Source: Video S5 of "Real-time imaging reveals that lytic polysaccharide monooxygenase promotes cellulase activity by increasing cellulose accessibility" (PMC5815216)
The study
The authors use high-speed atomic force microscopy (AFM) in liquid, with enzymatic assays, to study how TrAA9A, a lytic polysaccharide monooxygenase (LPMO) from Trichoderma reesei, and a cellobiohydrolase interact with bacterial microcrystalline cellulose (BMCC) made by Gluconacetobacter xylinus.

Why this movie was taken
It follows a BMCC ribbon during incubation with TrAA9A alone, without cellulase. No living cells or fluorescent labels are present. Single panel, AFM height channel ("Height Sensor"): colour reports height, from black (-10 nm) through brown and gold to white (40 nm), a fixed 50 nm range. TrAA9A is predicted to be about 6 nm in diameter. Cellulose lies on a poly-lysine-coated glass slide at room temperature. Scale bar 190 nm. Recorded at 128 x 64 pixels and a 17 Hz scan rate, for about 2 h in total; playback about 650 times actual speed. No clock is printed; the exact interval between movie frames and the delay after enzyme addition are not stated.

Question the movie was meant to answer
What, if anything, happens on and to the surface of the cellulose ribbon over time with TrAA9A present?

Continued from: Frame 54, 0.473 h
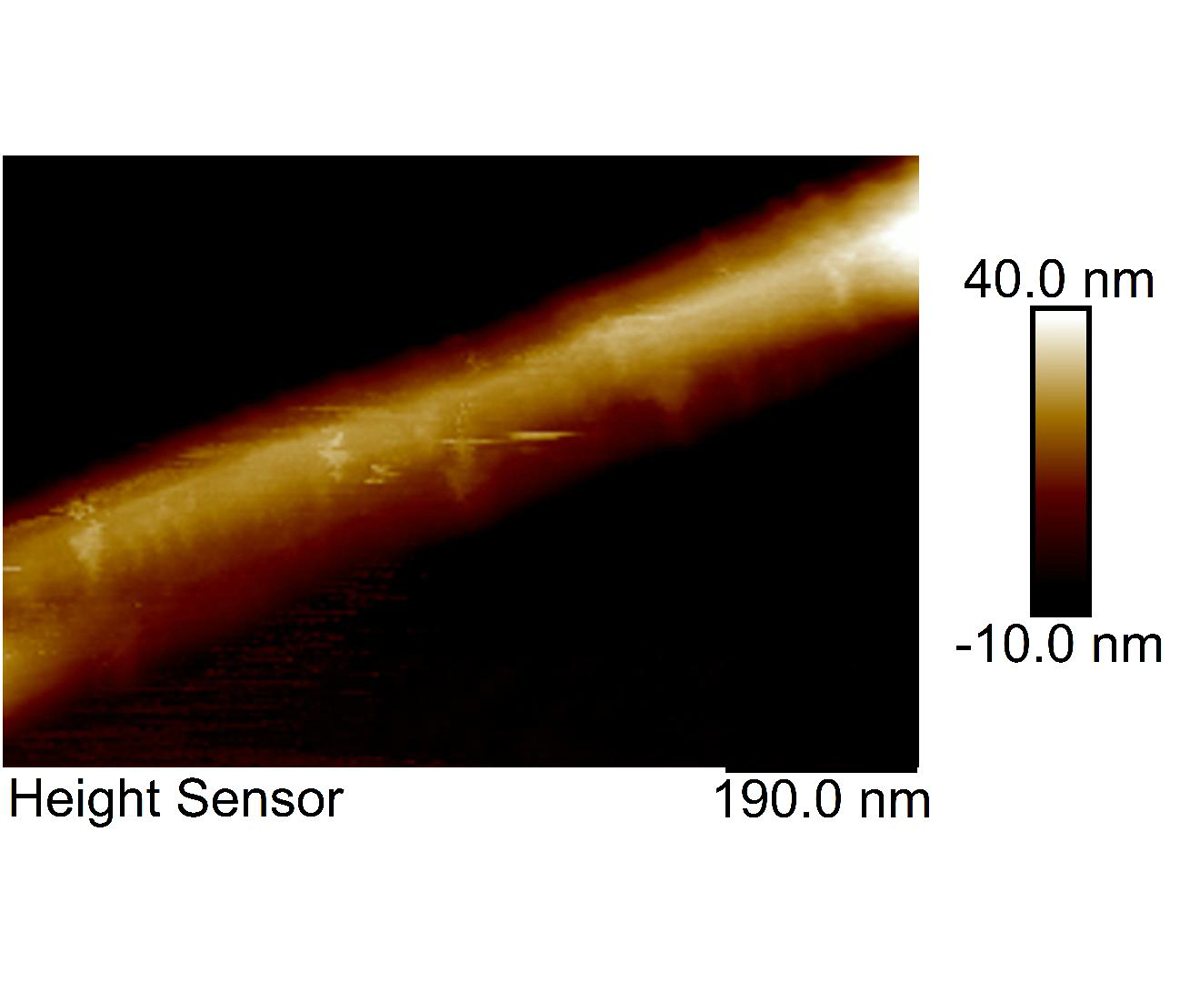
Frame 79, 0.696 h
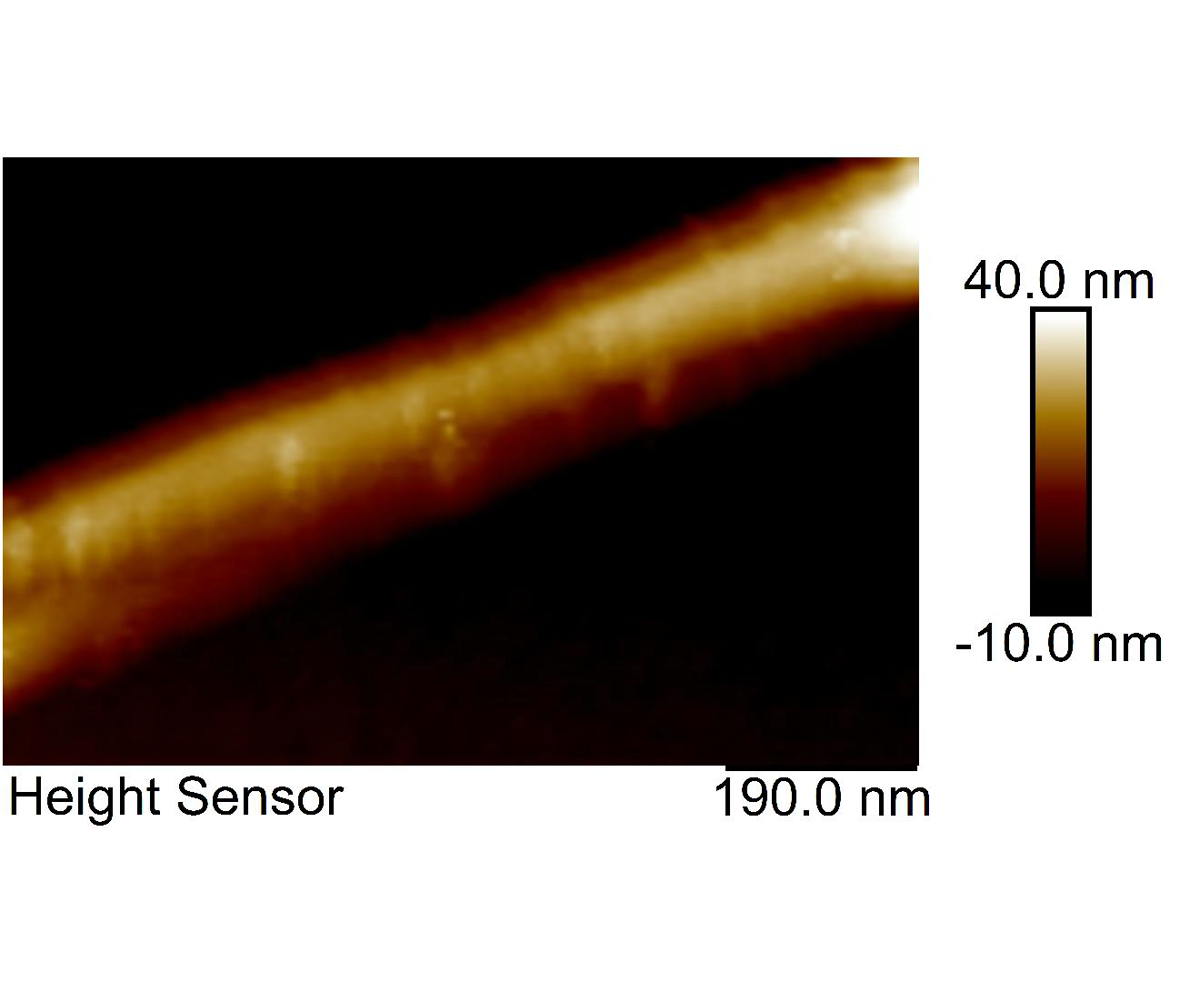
TrAA9A, if it forms these deposits, seems to shift between neighbouring sites while the ribbon stays intact. The bump between the thinner end and mid-ribbon has returned roughly 30 nm to about its earlier site. It lay partway back from about 0.51 to 0.63 h and completed the shift by 0.66 h. The bumps on either side kept their spacing, so drift cannot explain this. Its displacement at 0.473 h was therefore not lasting. Sliding, tip dragging or exchange between adjacent sites all remain possible.

The mid-ribbon site again gathered and lost material: a compact lump near 0.59 h was brighter by 0.63 h and had broken into small fragments by 0.66 h. Repeated filling suggests an accessible patch that holds a loose enzyme cluster, although a loosened microfibril could flicker too. Another bump appears beside the thinner-end one by 0.66 h, while the flank patch nearer the thicker end persists. The crest and width are unchanged, so cleavage remains unshown.

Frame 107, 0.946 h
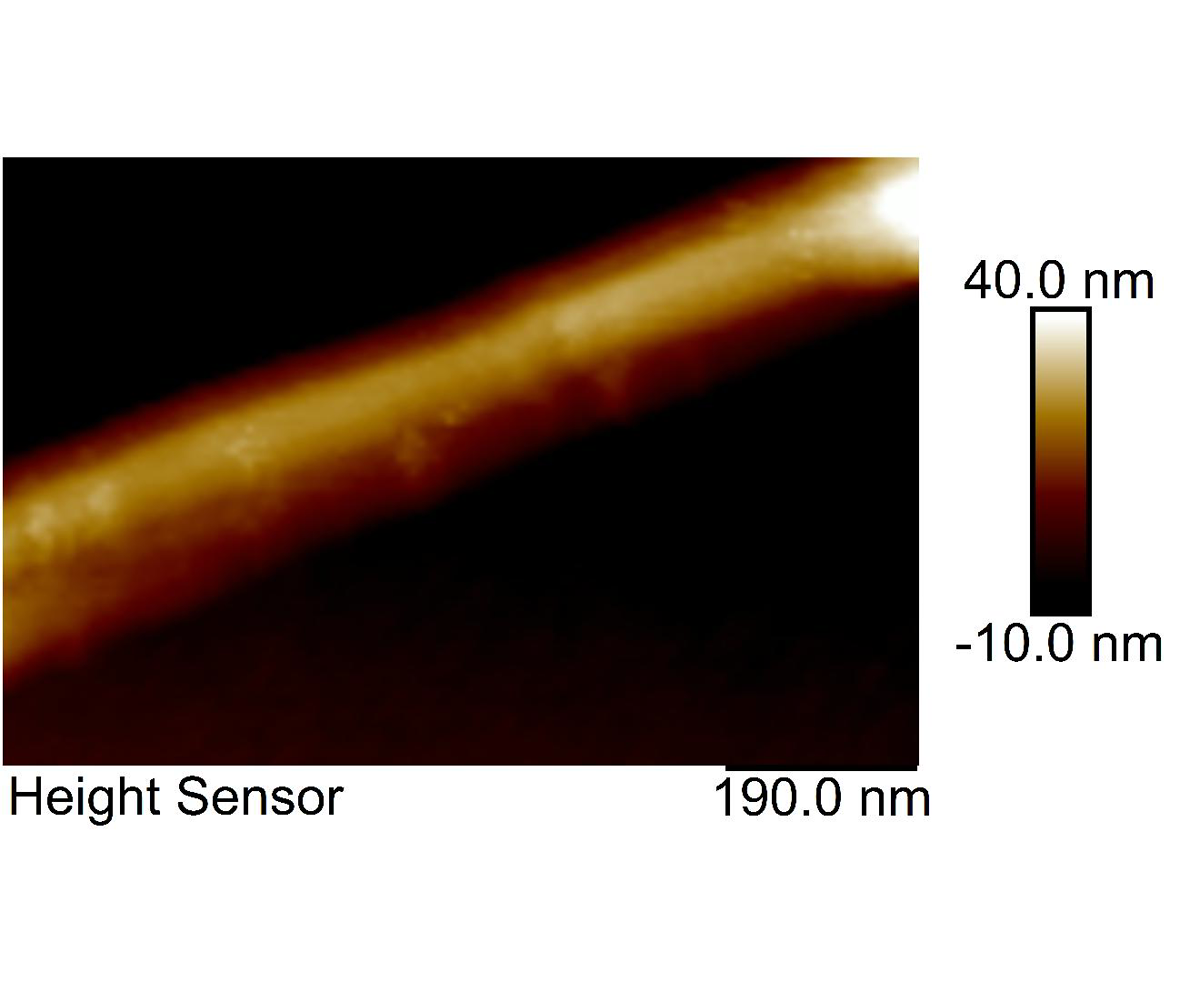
TrAA9A, if it makes up these deposits, continues to exchange on the ribbon while the cellulose bundle stays intact. A second bump joined the one near the thinner end from about 0.84 h, roughly 70 nm further along the crest, and both persist. The long-lived bump between the thinner end and mid-ribbon stayed compact until about 0.87 h and had cleared by 0.902 h. A compact bump was back at nearly the same place at 0.911 h, and by 0.946 h it had loosened into a ragged patch. Because the new thinner-end bump came first, it cannot simply be the old one relocated.

That deposit therefore held its neighbourhood for about half an hour, then emptied and refilled within a minute. Quick refilling suggests an accessible patch of cellulose that keeps capturing enzyme, rather than one molecule sitting still; a locally lifted microfibril settling and rising again could look similar. The mid-ribbon site again bulged and shrank, while the flank patch nearer the thicker end barely changed and may be part of the cellulose.

Most marks drifted together by about 40 nm. The crest beneath the site showed no pit while it was clear, and the ribbon has not visibly thinned or split, so TrAA9A cleavage remains unshown.

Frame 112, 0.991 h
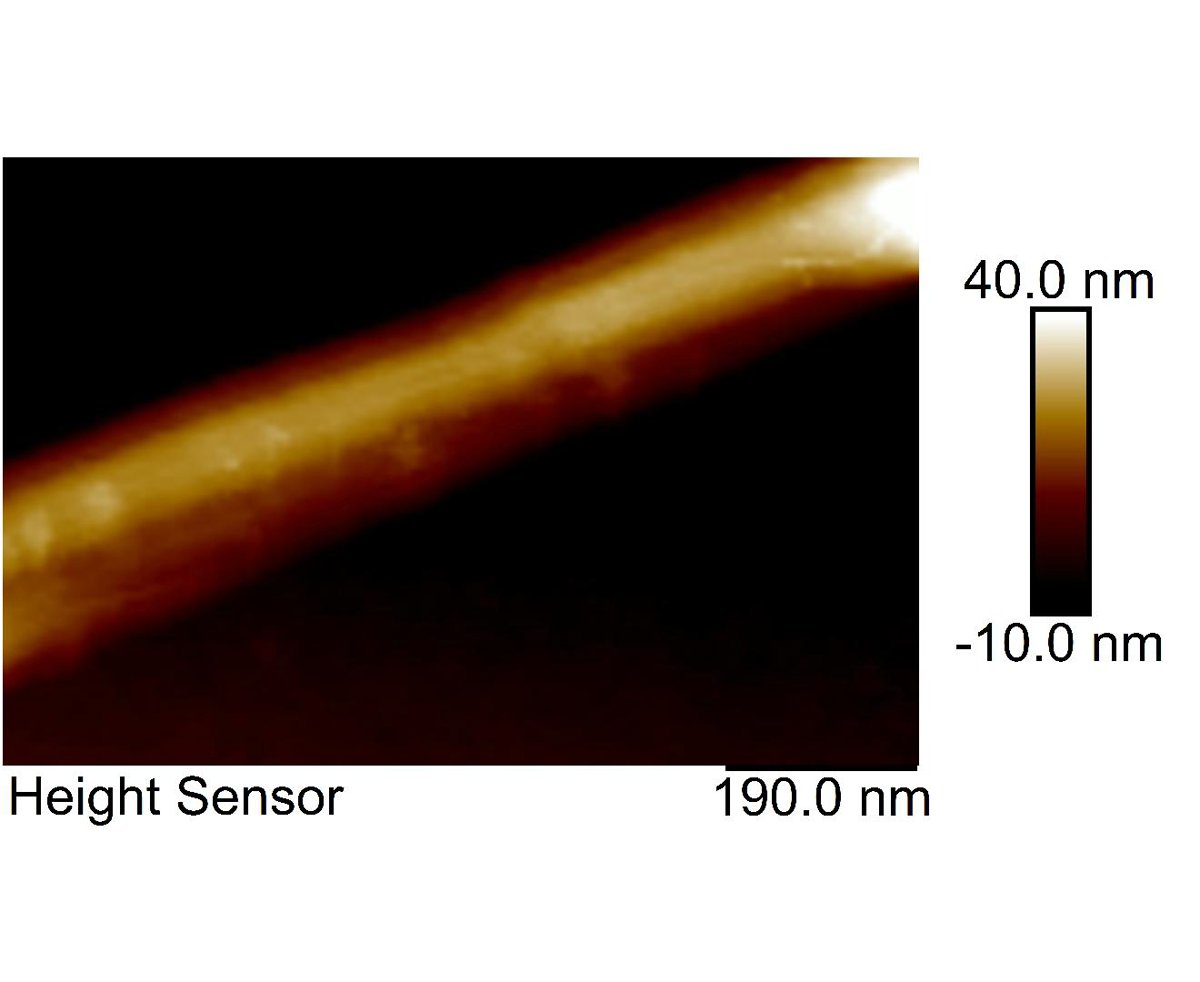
TrAA9A, if it forms these deposits, keeps exchanging at an established site between the thinner end and mid-ribbon. The ragged patch there gathered into a compact bump by 0.955 h, shrank to a thin streak and had nearly vanished by 0.973 h. Two small specks now sit on the crest about 45 nm apart. Rebinding or tip-swept enzyme would explain such rapid turnover, as could a loose microfibril flicking under the tip.

The two bumps near the thinner end kept their spacing, so their material is held more firmly, whether enzyme or cellulose. The mid-ribbon flank patch again split and re-formed.

Faint lengthwise lines sharpened on the flank by the side strand at 0.964 h and partly remain. They probably mark the edges of bundled microfibrils. Loosening is possible, but a sharper tip could also reveal them, and the unbroken crest and unchanged width still show no cleavage.

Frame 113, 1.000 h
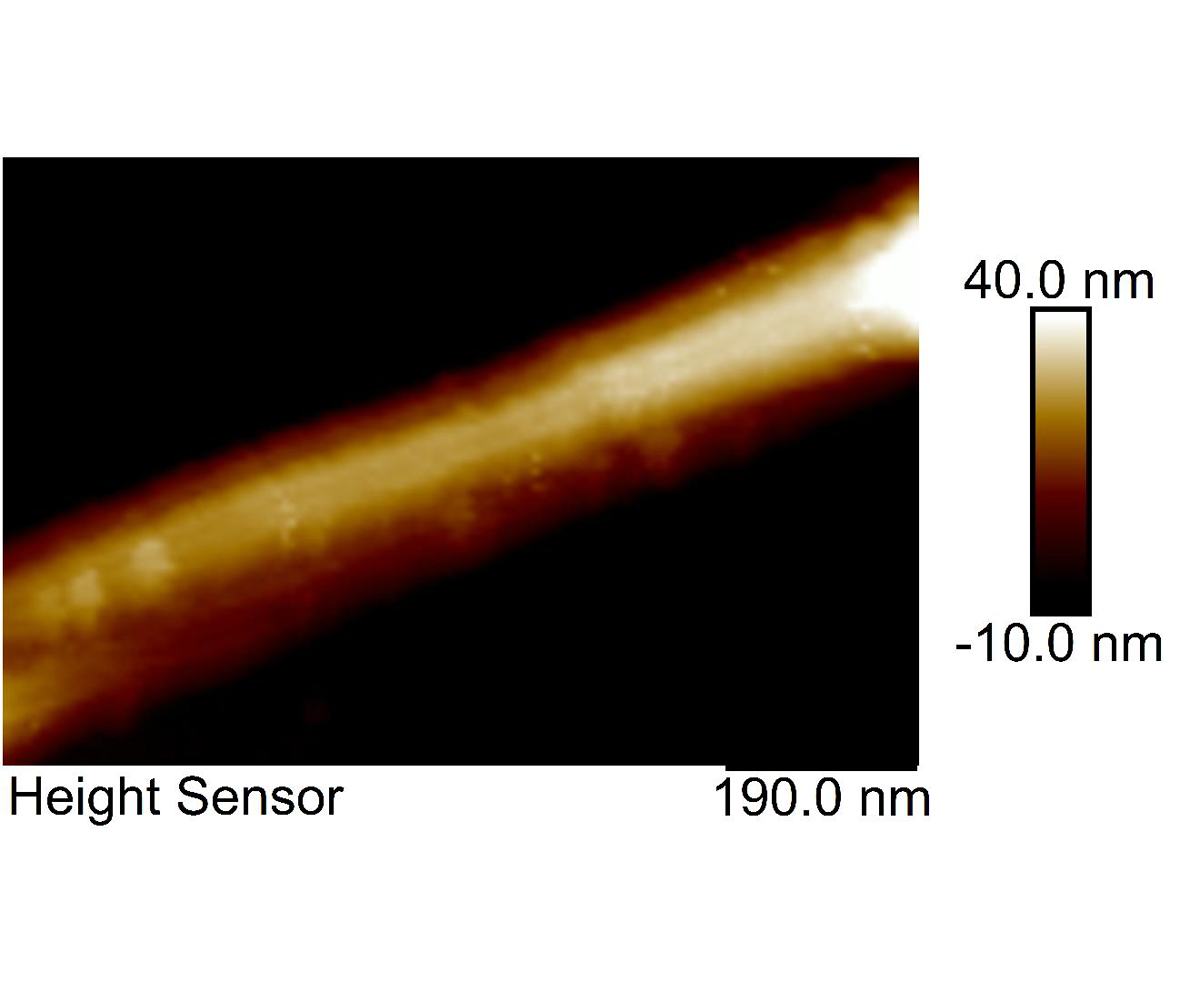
The ribbon stays intact, and its surface material still divides into firmly held and loosely held parts. The two thinner-end bumps, both flank patches and the crest all moved together by about 75 nm with unchanged spacing, so this is stage drift or re-positioning rather than cellulose creep. The crest toward the thicker end reads several nanometres higher while the glass reads lower, which fits changed levelling, not swelling.

After allowing for the shift, the two specks between the thinner end and mid-ribbon did not survive as a pair. One site now carries a string of dots running across the ribbon, and the other has almost cleared. A similar new string sits on the mid-ribbon flank. Such dots on successive scan lines suggest something loose being nudged by the tip, perhaps weakly bound TrAA9A or a lifted microfibril, although intermittent tip contact could produce them too. With no pit or split in view, cleavage remains unshown.

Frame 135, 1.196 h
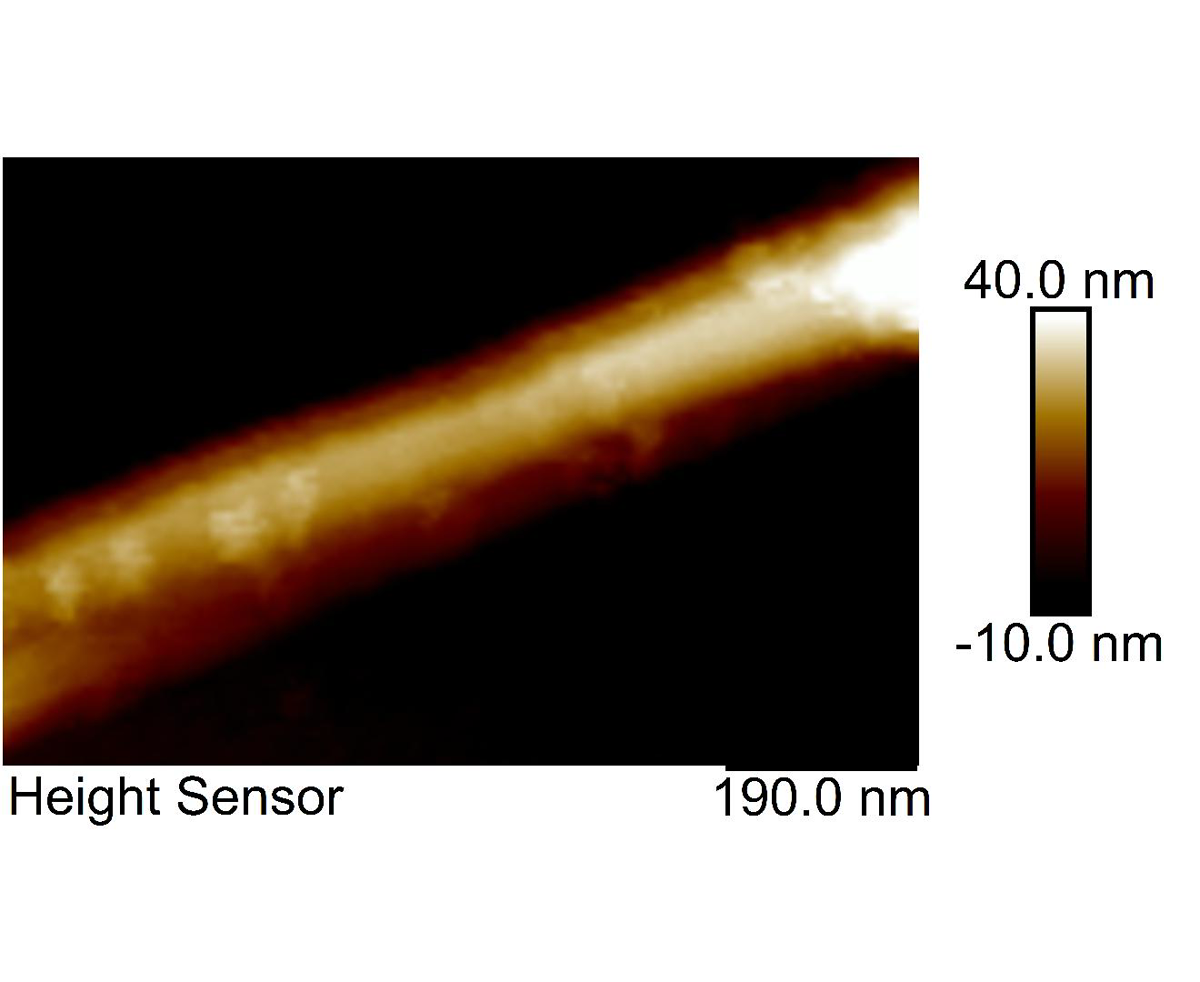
TrAA9A, if it forms these deposits, keeps arriving and leaving along the thinner half of the ribbon without a clear net gain. The site between the thinner end and mid-ribbon refilled by 1.009 h and still holds a bump. Early in this interval three bumps stood at the thinner end; the outermost had gone by 1.161 h, while the other two kept their spacing. A ragged deposit about 5 nm tall flashed up between these bumps and the mid-ribbon-side site at 1.161 h, was absent from 1.170 to 1.188 h, and a larger one, about 7 nm tall and 55 nm across, now sits there. Four deposits again line the crest, but the newest has been seen in this form for only one scan. Their clustering could mean locally disordered cellulose, or cuts that open new binding sites, but neither is shown.

Elsewhere, a compact mid-ribbon bump at 1.036 h was gone by 1.062 h. The upper flank near the thicker end roughened repeatedly and now carries its largest patch yet, about 5 nm tall, which could be loose enzyme or a lifted microfibril. The long-lived lower-flank patch nearer the thicker end persists with a ragged edge. The ribbon's core is still continuous, without clear thinning or splitting, so cleavage remains unshown.

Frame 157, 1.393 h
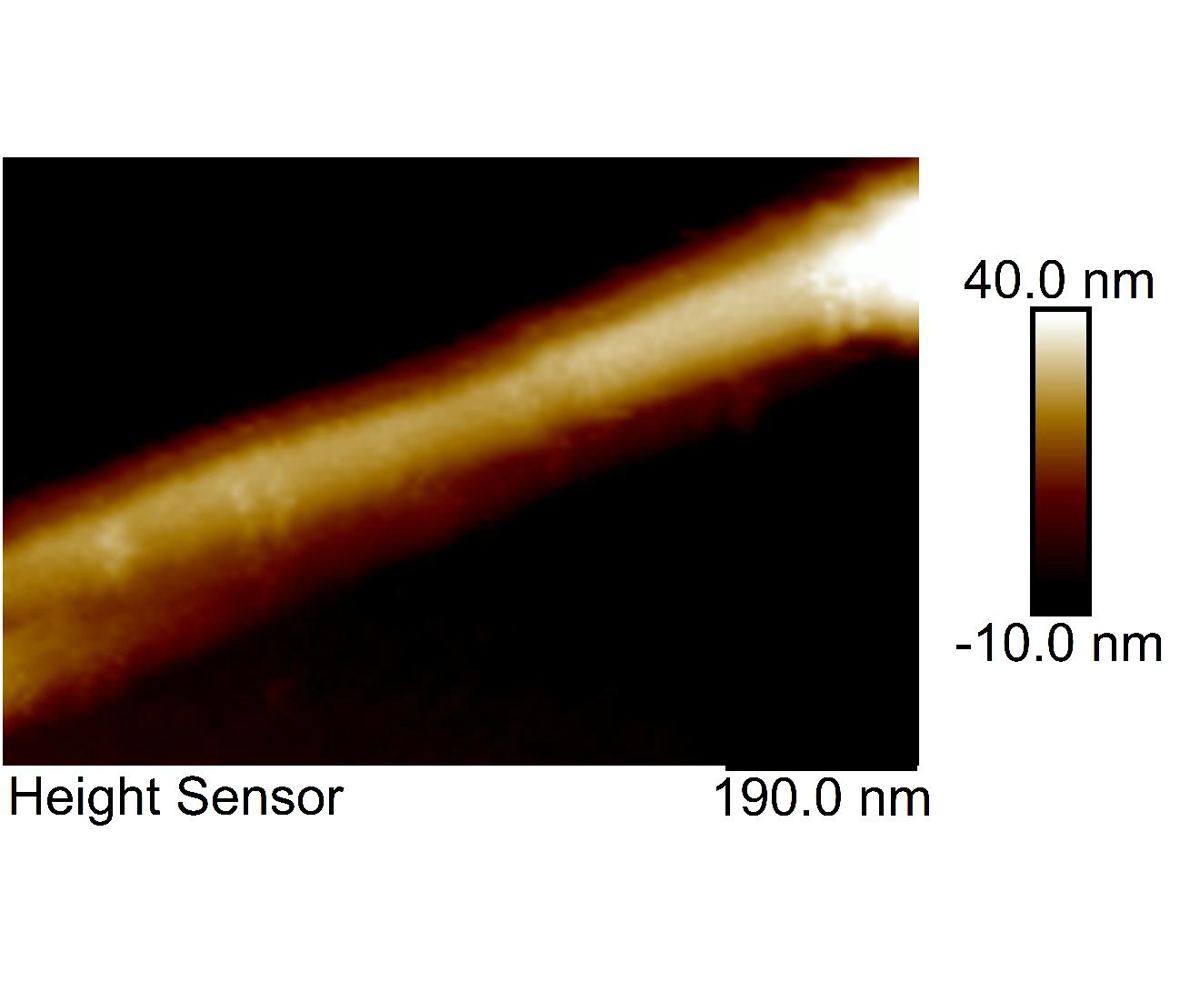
TrAA9A, if it forms these deposits, seems to be redistributing along the thinner half of the ribbon and then partly leaving it. The ragged newcomer was gone by 1.205 h, just as the neighbouring bump toward the thinner end broadened to about 60 nm. At 1.321 h that bump narrowed again and a lump about 5 nm tall stood close to the newcomer's old site, until it too was lost by 1.348 h. This reciprocal change fits loosely held enzyme exchanging between sites about 100 nm apart, though coincidence is possible. The outermost thinner-end bump, held since about 0.05 h, turned ragged at 1.295 h and was gone by 1.304 h. Its neighbour remains, while the site toward mid-ribbon has broken into faint specks.

The lower-flank patch nearer the thicker end, in place since about 0.28 h, vanished between 1.232 and 1.241 h and only small marks revisited it. It was therefore probably not a fixed part of the bundle. A smaller lower-flank mark further toward the thicker end persists from about 1.295 h. The upper-flank roughness nearby became streaky around 1.295 h, flared again between 1.366 and 1.384 h, and is now clear.

Release, tip sweeping, or loosened microfibrils settling back could each explain these losses. No pit or split remains where material left, so cleavage is still unshown.

